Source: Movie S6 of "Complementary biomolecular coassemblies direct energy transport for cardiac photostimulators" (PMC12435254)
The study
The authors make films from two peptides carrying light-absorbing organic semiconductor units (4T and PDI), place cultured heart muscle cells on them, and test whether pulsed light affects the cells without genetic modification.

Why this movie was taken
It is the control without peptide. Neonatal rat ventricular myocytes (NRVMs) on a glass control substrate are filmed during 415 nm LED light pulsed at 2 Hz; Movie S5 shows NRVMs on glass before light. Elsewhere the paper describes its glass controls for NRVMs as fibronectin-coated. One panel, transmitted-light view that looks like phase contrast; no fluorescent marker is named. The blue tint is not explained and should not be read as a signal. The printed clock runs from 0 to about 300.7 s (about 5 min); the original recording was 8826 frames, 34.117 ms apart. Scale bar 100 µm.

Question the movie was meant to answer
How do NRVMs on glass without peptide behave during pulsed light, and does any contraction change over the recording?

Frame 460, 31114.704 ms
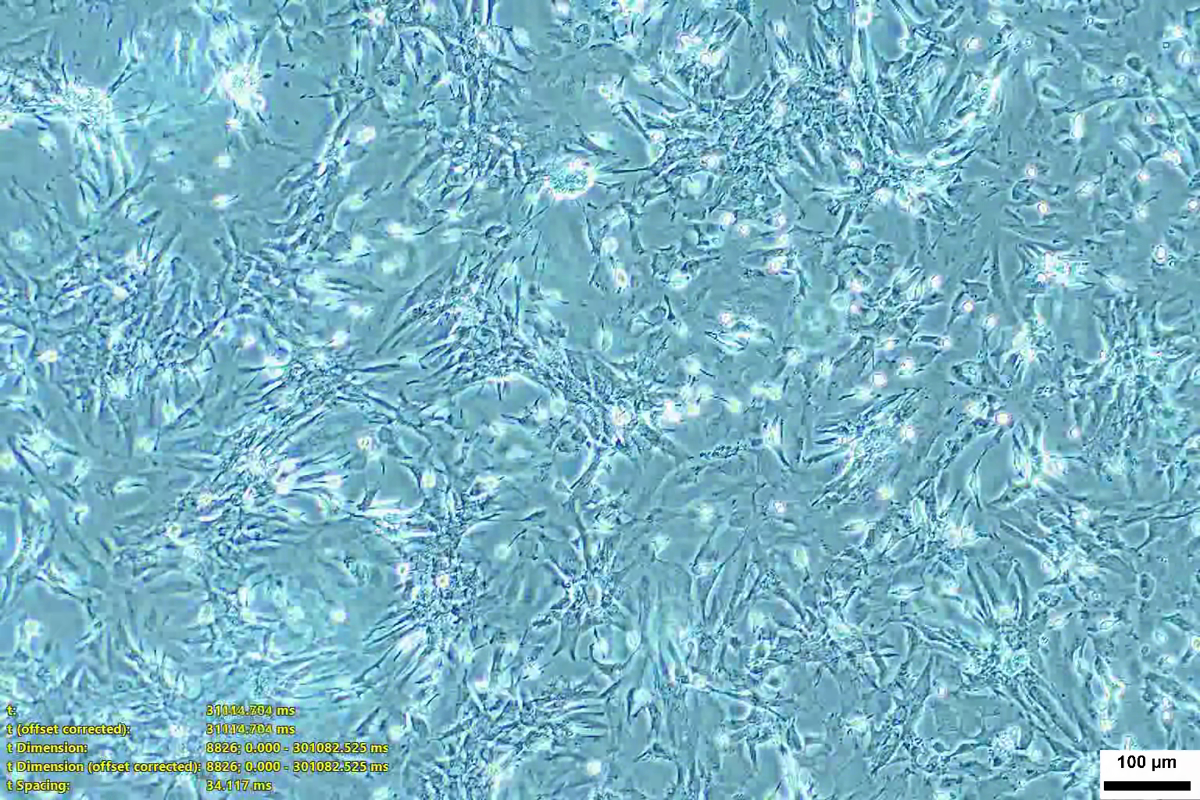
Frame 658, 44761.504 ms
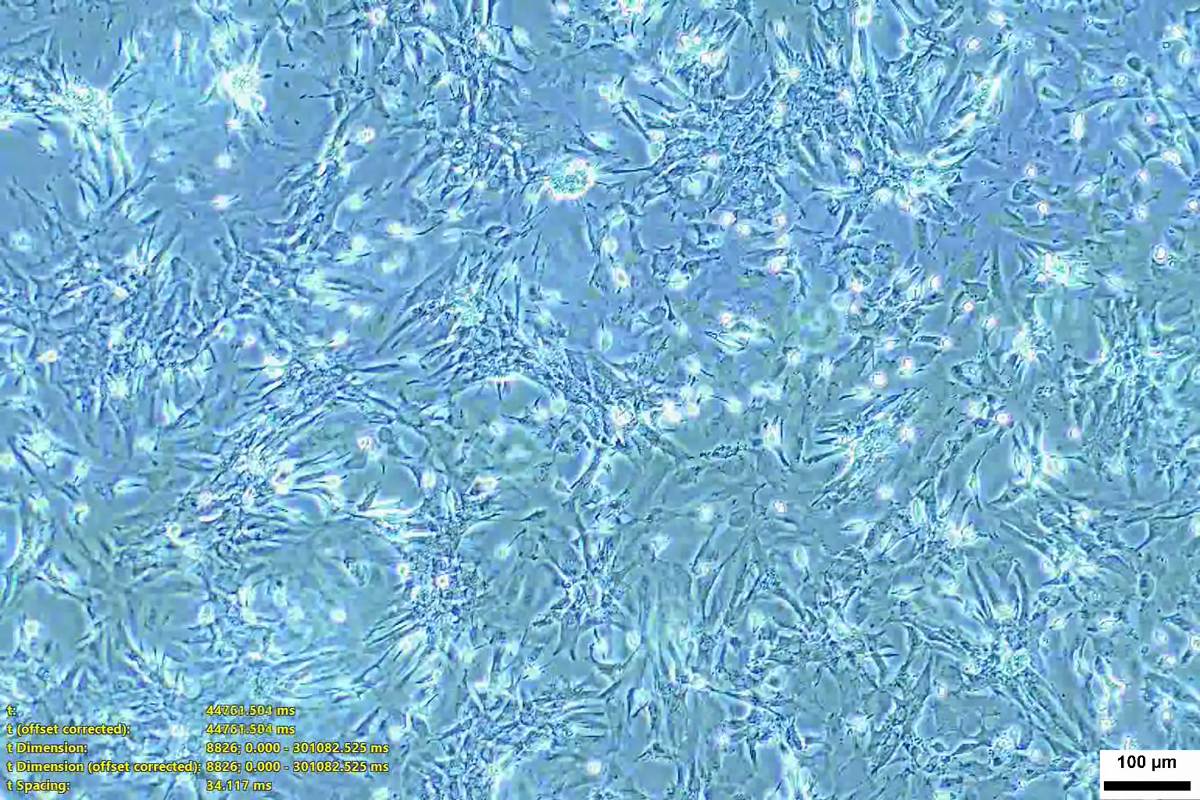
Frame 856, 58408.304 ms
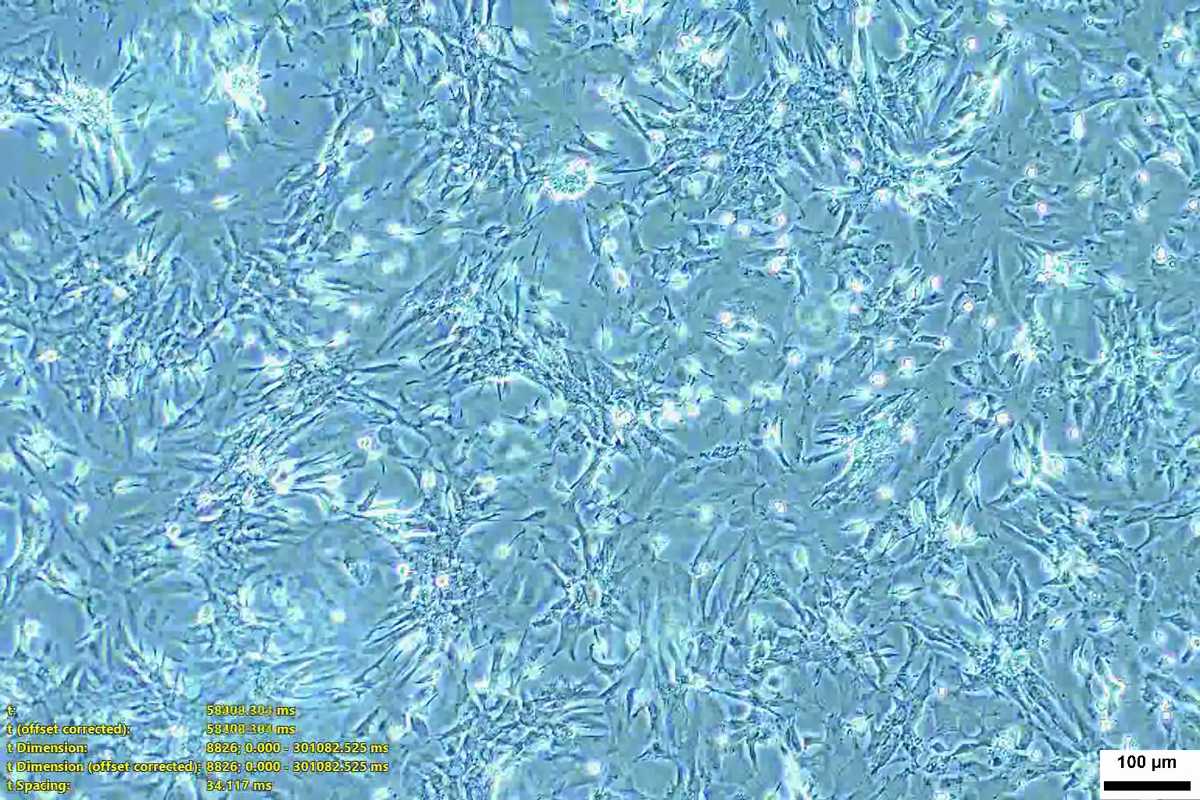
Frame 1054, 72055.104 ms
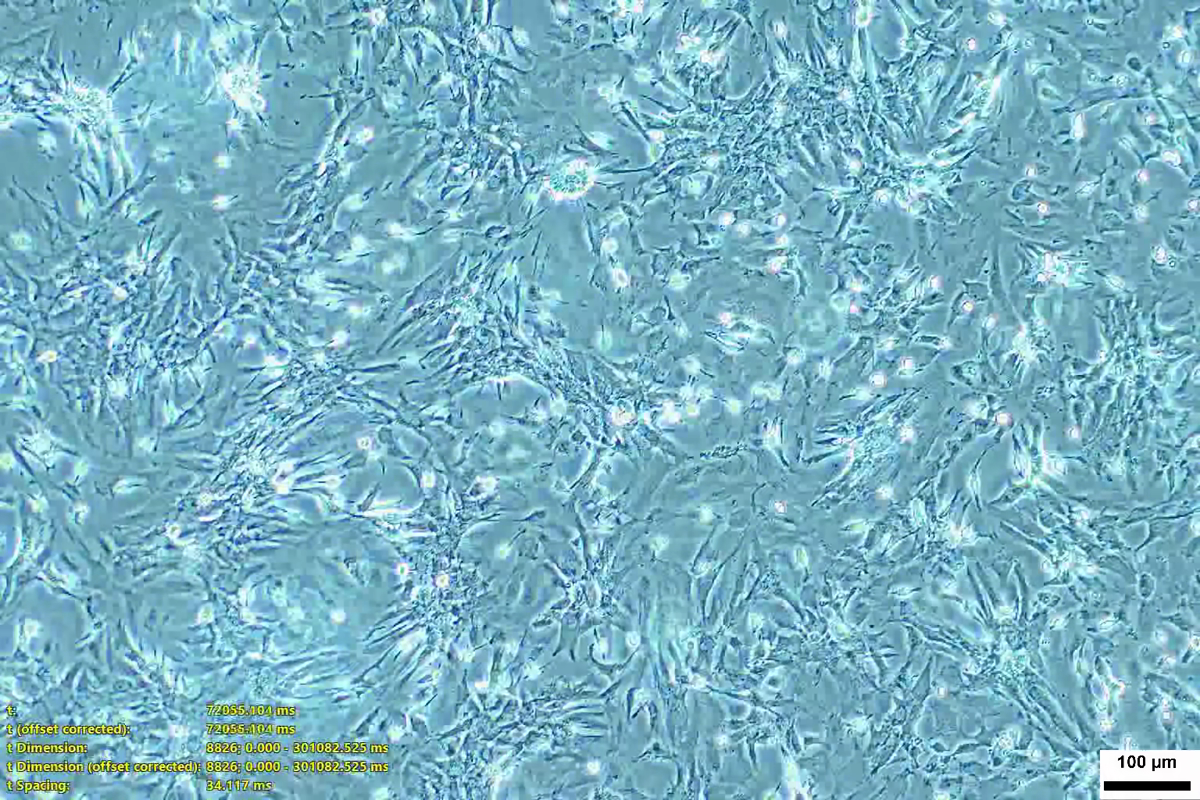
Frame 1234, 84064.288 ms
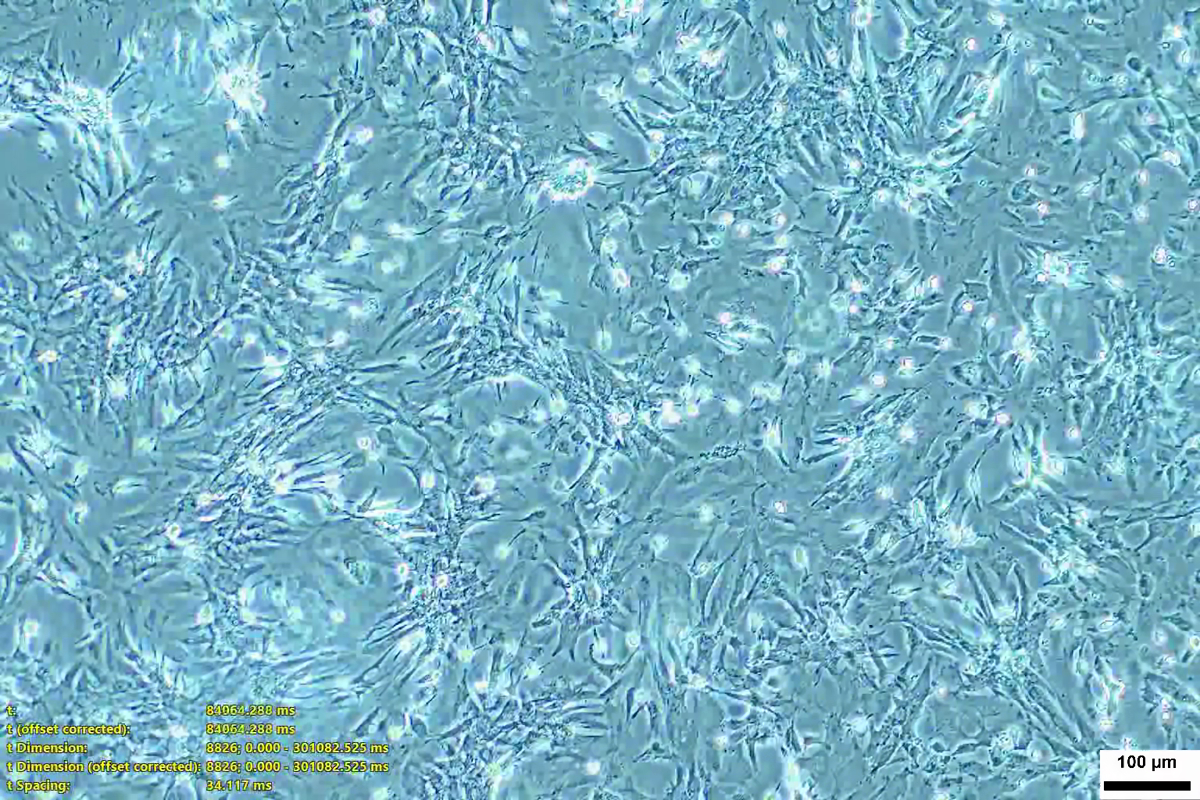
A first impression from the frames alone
Coupling seems to switch near 124-126 s, from every recorded border beat being shared to most being blocked. In the listed events, the border beats at 15.8, 35.5, 76.4, 101.0, 108.6, 120.1 and 123.9 s all occur with, or one image before, a contraction of the largest network. From 126.1 s most border beats occur without it. Simple rate-dependent block fits poorly: border beats fail after listed gaps of about 8-10 s (137.6, 274.0, 283.8 s), while the beat at 285.5 s succeeds 1.7 s after the last one. Two readings are possible (inference). The junction may have weakened, or the early shared beats may have come from a different trigger and a new, poorly connected pacemaker woke inside the larger border focus at about 126 s. The summary treats this as one border pacemaker with block, which does not explain the change.

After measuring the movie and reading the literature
Heart-cell focus speeds up; neighbour mostly ignores it
In one glass control dish under pulsed light, a small patch of heart cells shared all 7 of its beats with a large neighbouring patch during the first 125 seconds, then sped up about five-fold and shared only 8 of its next 53, for reasons the film cannot settle.

The cause cannot be tested here: there is no voltage, calcium or pacing record, images are 0.55 s apart, and only one field was filmed. What can be counted is clear.

The dish holds several patches of heart cells that contract separately. Motion mapping separates a large left network, upper and right networks, and two small foci on the lower border. Before 125 s all 7 border beats are shared with the left network; afterwards 8 of 53 are. Missed beats are unlikely: about 25 isolated ones were expected early at the late rate, and none is seen.

Two things changed. The border sped up from 3.4 to 18 beats per minute, with gaps already shortening before the first failure, while the network stayed near 3. Transmission also fell. The first reader was right that rate alone is not enough: late shared and failed beats have the same median gap, and recent beat load does not separate them. At matched gaps, 3/3 early against 3/11 late is suggestive only (p = 0.055).

Movie S5, the same field before light, cuts both ways. One clear border beat fails at 4.9 s, so failure does not need light. But 17-18 of 22 border beats are shared, including several only 1.1-1.6 s apart. The network could follow a fast border then, which argues against simple outrunning and for a real fall in transmission late in S6. I lowered my own account accordingly.

The two readings are not equal but neither is excluded. Against a new trigger, the border is ahead of the network in 6 of 15 shared beats, on both sides of 125 s, and B is ahead of A at 119.5 and 123.9 s; nine beats are unresolved. For it, 11 late beats involve B alone, none shared, none seen earlier. A third network accompanies 2 of 7 early shared beats, at 15.8 and 108.6 s, but also 6 late failures. Against a lasting junction failure, the network still joins in every quarter of the late phase.

Best account (inferred, 45%): a focus warms up while its exit conduction becomes low and erratic. The paper does not report this. It cites S5/S6 only for the absence of sustained photoresponsivity, and Fig. 6 plots whole-sample calcium rates. Unstable multi-site beating and source-sink failure in such cultures are known; the beat-by-beat change in this one dish is what is left as new.

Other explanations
1. New, poorly connected site in B wakes near 126 s, about 30%. For: B-only beats are 0 before and 11 after, 0/11 shared; late beats with A and B together are shared 6/13, the rest 2/40 (p = 0.0016); S5's fast runs were mostly shared, so the late rhythm differs. Against: B was already ahead of A in shared beats at 119.5 and 123.9 s; A+B beats still fail 7/13. Sampling phase blurs wave type. Test needed: full-rate order inside B; cannot be run.
2. Weakened junction or less excitable L as the main event, about 20%. For: S5 18/22 and early S6 7/7 against late 8/53; the fall outlasts 8-9 s gaps. Against: L still joins in every quarter (1/12, 4/18, 2/14, 1/9); one S5 failure at 4.9 s with full border beats. Test needed: pacing or voltage map; cannot be run.
3. A third network triggers the early shared beats, about 3% for all seven. For: upper network first at 15.8 s, right network at 108.6 s (2/7). Against: none seen with the other five; third-network beats at 127.7-137.6, 205.2 and 294.8 s fail.
4. Artefact, about 2%: L relaxes over seconds, noise is low, the LED tint recurs throughout.
L leading: 0/15 in S6, 1/22 in S5, but 9 S6 beats are unresolved.
Light as cause: untestable. Light is on throughout S6, so nothing marks 125 s.

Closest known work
Nearest opened: PMC4452796 (passages), NRVM monolayers on glass and PDMS with irregular intervals, several activation sites, pauses between bursts, reentry on glass. Same: unstable multi-site activity. New here: beat-by-beat sharing between one focus and its neighbour, and its change within 5 min.
PMC6864514 (passages): pacemaker spheroids beside NRVM monolayers; the share of beats driven by the source depends on geometry. Same: small source failing to drive a sink. Differs: engineered source; no within-recording change in the passages read.
PMC21500 (bursting calcium rotors): reference-list title only; could not be read.
PMC5081362, PMC4244803: search openings only.

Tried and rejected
Block by preceding gap: no late relation, and S5 shares gaps of 1.1-1.6 s. Rest since last L beat: weak, 1/11 under 5 s to 4/10 over 20 s. Beat load: late AUC 0.51-0.55. My own first account, a fast focus simply outrunning a slow neighbour, was narrowed after scoring S5. Whole-frame differences: dominated by tint. Steps near 100 s: my reference-window boundary. Focus search in S2/S4: mainly compression artefact and scale bar, discarded.

